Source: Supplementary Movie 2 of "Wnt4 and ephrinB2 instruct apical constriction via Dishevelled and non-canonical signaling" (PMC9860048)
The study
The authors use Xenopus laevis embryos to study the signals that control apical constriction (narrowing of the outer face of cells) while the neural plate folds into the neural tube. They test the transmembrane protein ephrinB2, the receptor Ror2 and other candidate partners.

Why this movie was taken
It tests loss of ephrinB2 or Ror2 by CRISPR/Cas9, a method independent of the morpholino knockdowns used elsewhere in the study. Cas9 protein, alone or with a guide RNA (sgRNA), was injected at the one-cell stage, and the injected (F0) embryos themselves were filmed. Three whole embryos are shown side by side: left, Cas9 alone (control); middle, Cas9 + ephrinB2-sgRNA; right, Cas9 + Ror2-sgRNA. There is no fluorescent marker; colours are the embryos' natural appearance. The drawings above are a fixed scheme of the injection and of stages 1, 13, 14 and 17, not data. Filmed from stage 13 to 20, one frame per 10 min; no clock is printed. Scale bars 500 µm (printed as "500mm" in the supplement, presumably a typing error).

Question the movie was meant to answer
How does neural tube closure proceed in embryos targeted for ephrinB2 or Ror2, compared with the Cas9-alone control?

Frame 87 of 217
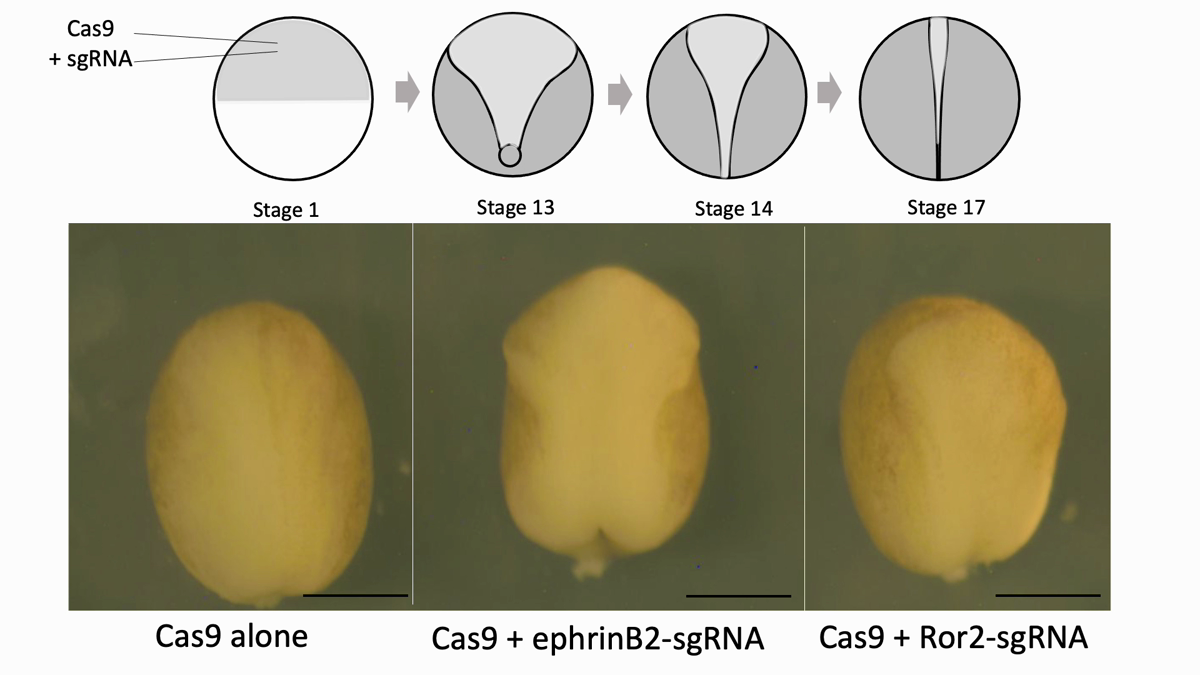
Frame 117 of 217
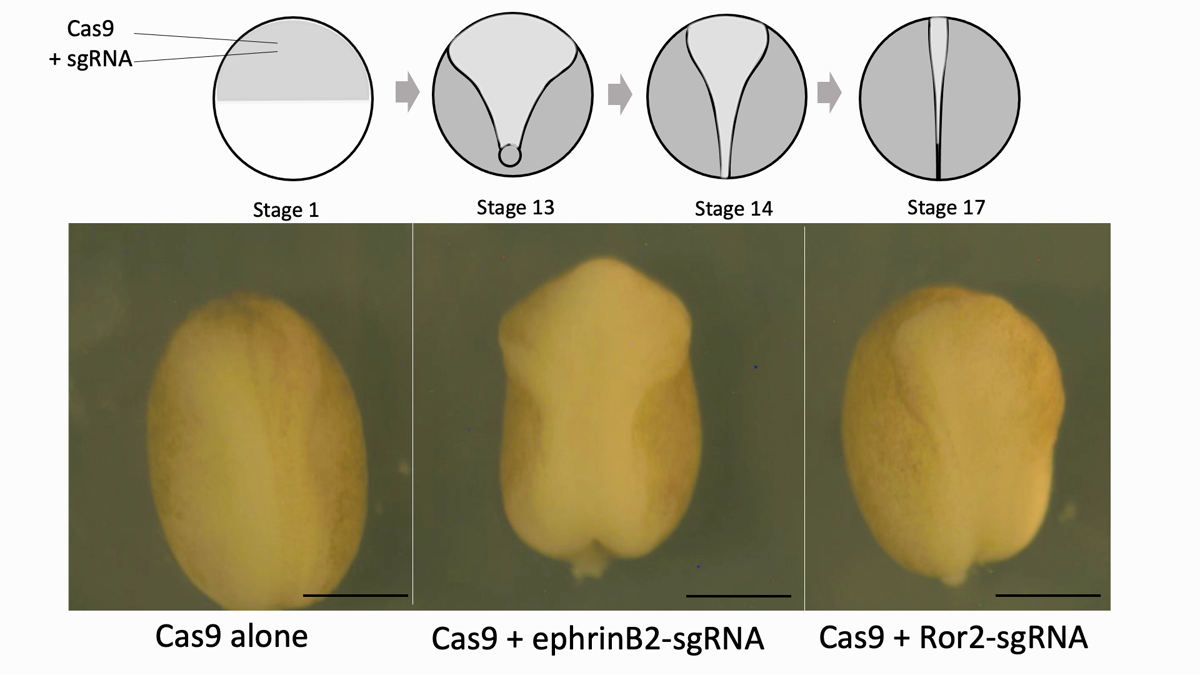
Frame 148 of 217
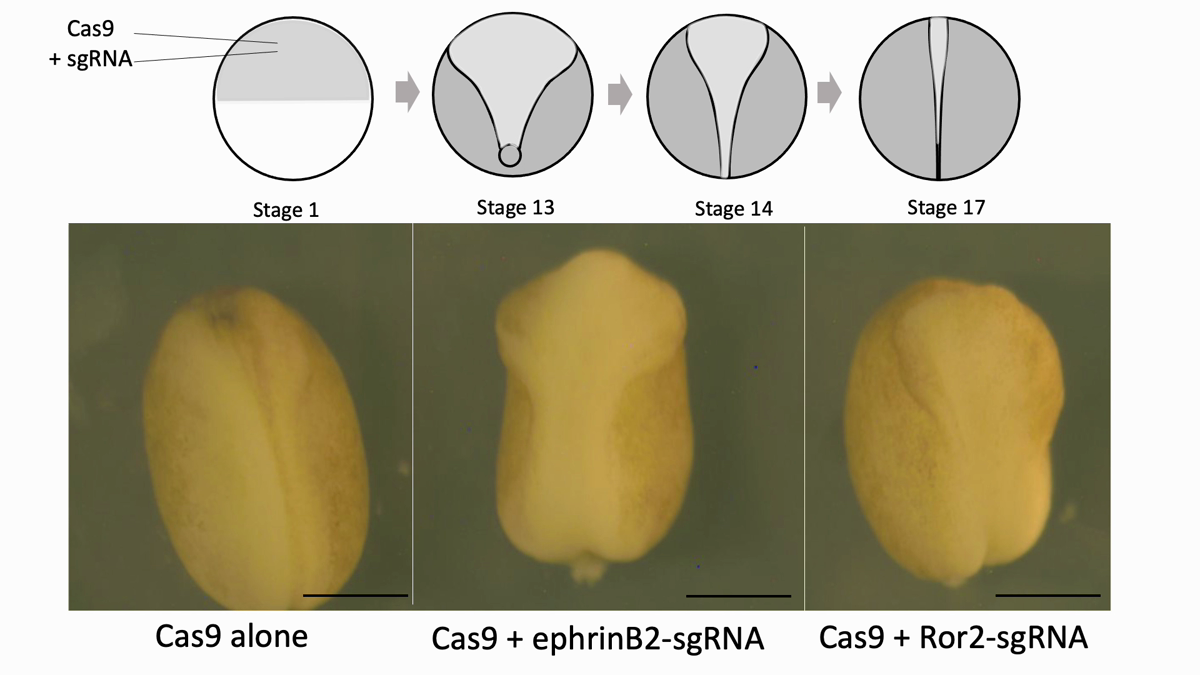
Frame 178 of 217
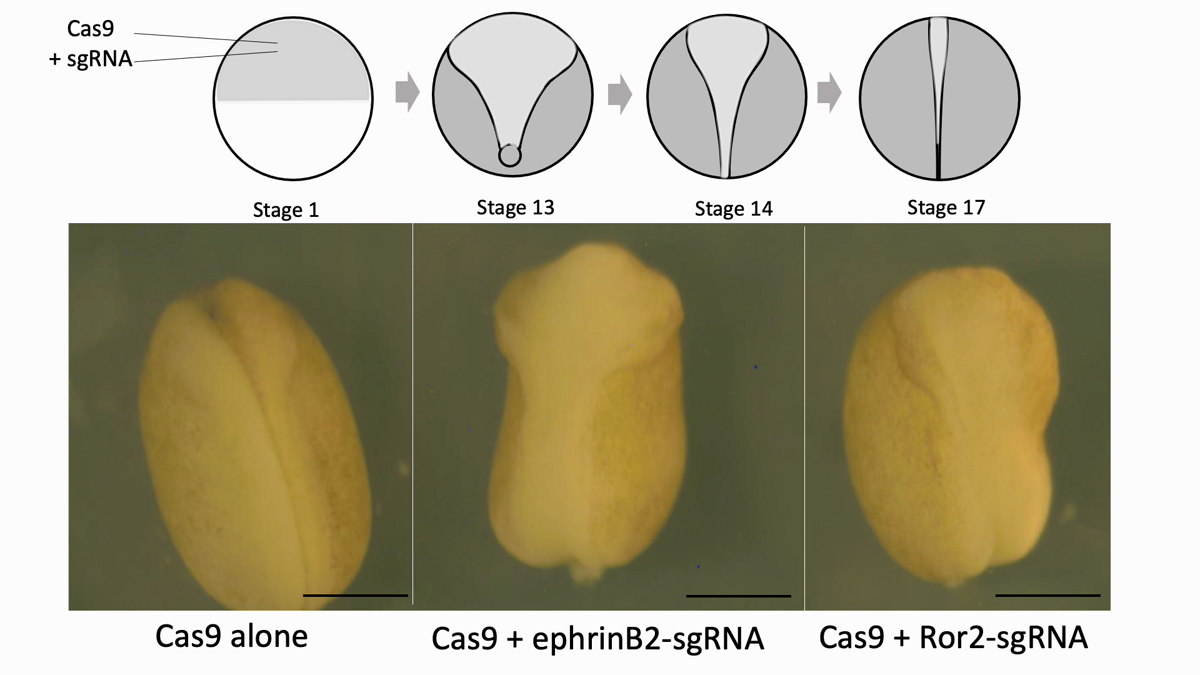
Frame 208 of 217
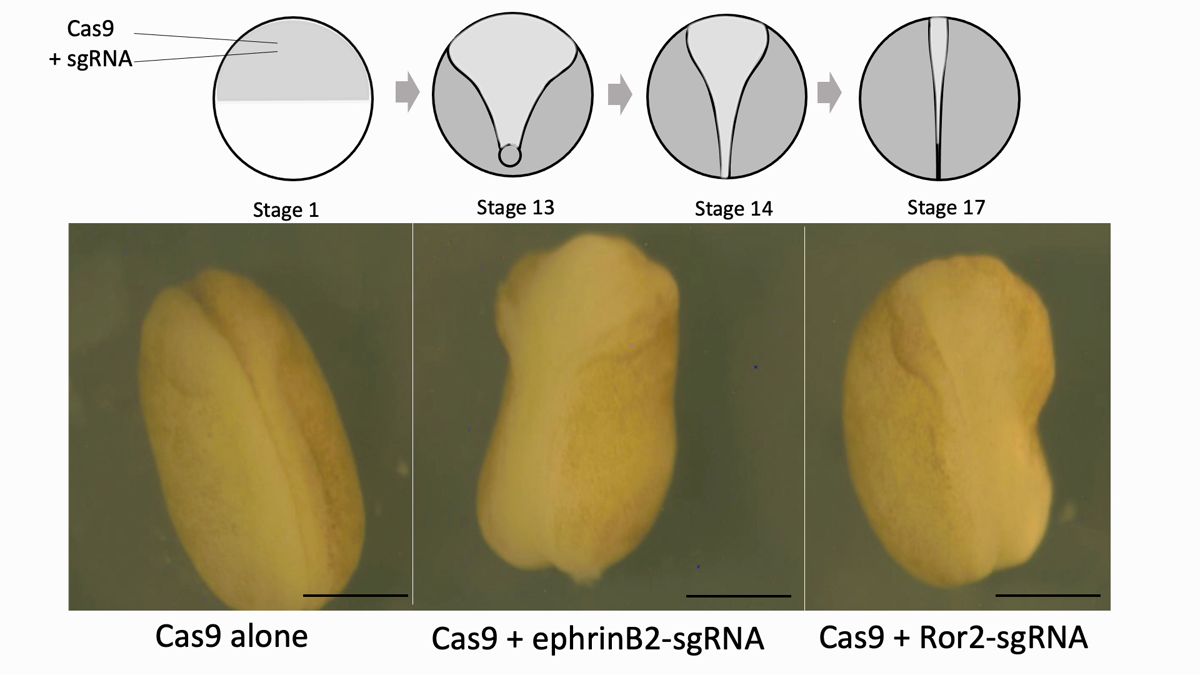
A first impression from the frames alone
The plate keeps narrowing and the body keeps lengthening without a midline furrow or pigment concentration. Seen: the pale trunk plate narrows (earlier measurement about 0.47 to 0.31 mm between frames 87 and 148) and the body lengthens, yet no midline groove, dark hinge or fold contact forms by frame 213. Over the same period the control forms a dark anterior patch and brings its folds together. Established: convergence and apical constriction are separable, and constriction concentrates cortical pigment. Inference: targeting ephrinB2 may spare much of the convergence while weakening constriction across the plate. Roll exaggerates the late narrowing, and there is one embryo per condition.

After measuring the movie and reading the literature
Neural plate narrows without folding after ephrinB2 targeting
In the one filmed frog embryo targeted for ephrinB2, the trunk part of the future spinal cord narrowed and the body lengthened about as in the control, but no deep dark groove or closed fold formed; this resembles published embryos whose neural cells cannot constrict, and the cell behaviour behind it was not visible.

A frog neural plate becomes a tube by cell intercalation, which narrows and lengthens the trunk plate (convergent extension), and by shrinkage of outer cell faces, which folds it and concentrates pigment (apical constriction). The reader proposed that ephrinB2 targeting spares much of the first and weakens the second.

The test that would decide this, cell outlines in genotyped embryos, cannot be run on this movie. The proxy I could run went against the simple version. Between frames 87 and 148 the plate lost about 38% of its roll-corrected width, but tracked trunk plate length rose only 16-22%; convergence at constant area needs about 60%. The tracker recovers known stretches accurately in a synthetic test, and changing the assumed cross-section does not remove the discrepancy. Residual constriction, thickening or edges hidden by folds must be considered.

What is seen, in 1 of 1 ephrinB2-targeted embryo: trunk width falls from 0.67 mm (frame 87) to 0.41 mm (143) after roll correction. It then falls only 6-17% more, depending on the section assumed, so narrowing does not clearly continue to 213. The body lengthens from 1.46 to 1.64 mm, and over the whole movie by 37% against at least 31% in the cropped control. The furrow detector finds the control groove (10-11 grey levels at 178) and almost nothing in the anterior ephrinB2 plate (0.3-0.7). A faint midline line and blastopore notch do exist.

Movie 1 agrees in part: its one ephrinB2 morphant lengthens 19%, as does its control, with a mid-trunk trough of 3.7-4.0 against 13-18. However, its body narrows less than the control and dark pigment does gather off the midline anteriorly. Plate width there is unreadable. Movie 5 has no ephrinB2 embryo.

The source paper reports closure defects in all of 11 ephrinB2 crispants; Supplementary Fig. 1f already outlines a narrow, flat trunk plate in one still. Failed constriction is measured in morphants only (Fig. 2; Supplementary Fig. 2g). Normal plates also pass through a keyhole shape (Supplementary Fig. 2h). The authors score short axes for Wnt4 crispants but name no such class for ephrinB2. I found no plot of narrowing or elongation.

The nearest paper, PMC9340557, shows that Shroom3 morphants converge, and for longer, when constriction fails. PMC9010020 shows posterior shroom3 crispant cells mostly still constrict, which keeps partial constriction open here. What is left as new is a single ephrinB2-targeted embryo that resembles these cases. Cause and mechanism are untested.

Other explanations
1. Partial constriction or plate thickening persists, causing much of the narrowing, too weakly to fold (about 30%; can coexist). For: the area deficit, faint midline line, mixed F0 sequence traces. Against: no visible pigment concentration. Edge hidden under rising folds would look the same.
2. Abnormal gastrulation holds the rear open and blocks folding secondarily (about 13%). For: one-cell injection affects all tissues; yolk plug and notch persist; the authors used D1.1 morpholino injection to avoid gastrulation defects; 9 of 9 Wnt4 crispants are scored as exogastrulae or short-axis closure defects. Against: the ephrinB2 body lengthens as in the control, and the D1.1 morphant also lacks a deep groove.
3. Roll artefact alone (about 3%). Rejected for 87-143; explains most of the later change.
4. Epidermal pushing (about 4%). PMC9340557 argues surface ectoderm is passive; not tested here.

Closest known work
Nearest: PMC9340557 (opened): Shroom3 morphant Xenopus keep midline-directed fold movement and have prolonged posterior intercalation without constriction. Same: trunk narrowing with failed constriction. Different: Shroom3, not ephrinB2; cell-level tracking. Left as new: only that ephrinB2 targeting may behave likewise, in 1 embryo.
PMC9010020 (opened): shroom3 crispants have strong anterior constriction failure; most posterior cells still constrict. This supports rival 1 for the trunk.
PMC9860048 (source, opened): ephrinB2 loss reduces constriction and F-actin; convergence not analysed.
PMC3839891 (abstract only): Lulu loss impairs hinge constriction.
PMC13132548 (abstract only): Ror in convergent extension.

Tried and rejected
Uncorrected width as evidence of narrowing to 213: mostly roll after ~150. Fading as the cause of the moving right edge: rejected by tracking. Flow underestimation or section shape as the cause of the area deficit: not supported by synthetic stretch and ellipse tests. Pigment ratio: uninformative. Control plate width: edges too faint. Ror2 plate width: right edge at the limb. Movie 1 jumps at 130-135 and restarts at 260; measured at frames 1-256, avoiding the jump. In its ephrinB2 morphant an anterior dark trough of 16.7 appears at 0.31 of the width (frame 256, probably the uninjected side), so pigment does concentrate there off the midline; and its body narrows less than control (184 to 162 px, -12%; control 166 to 137, -17%), both of which count against a clean repeat.

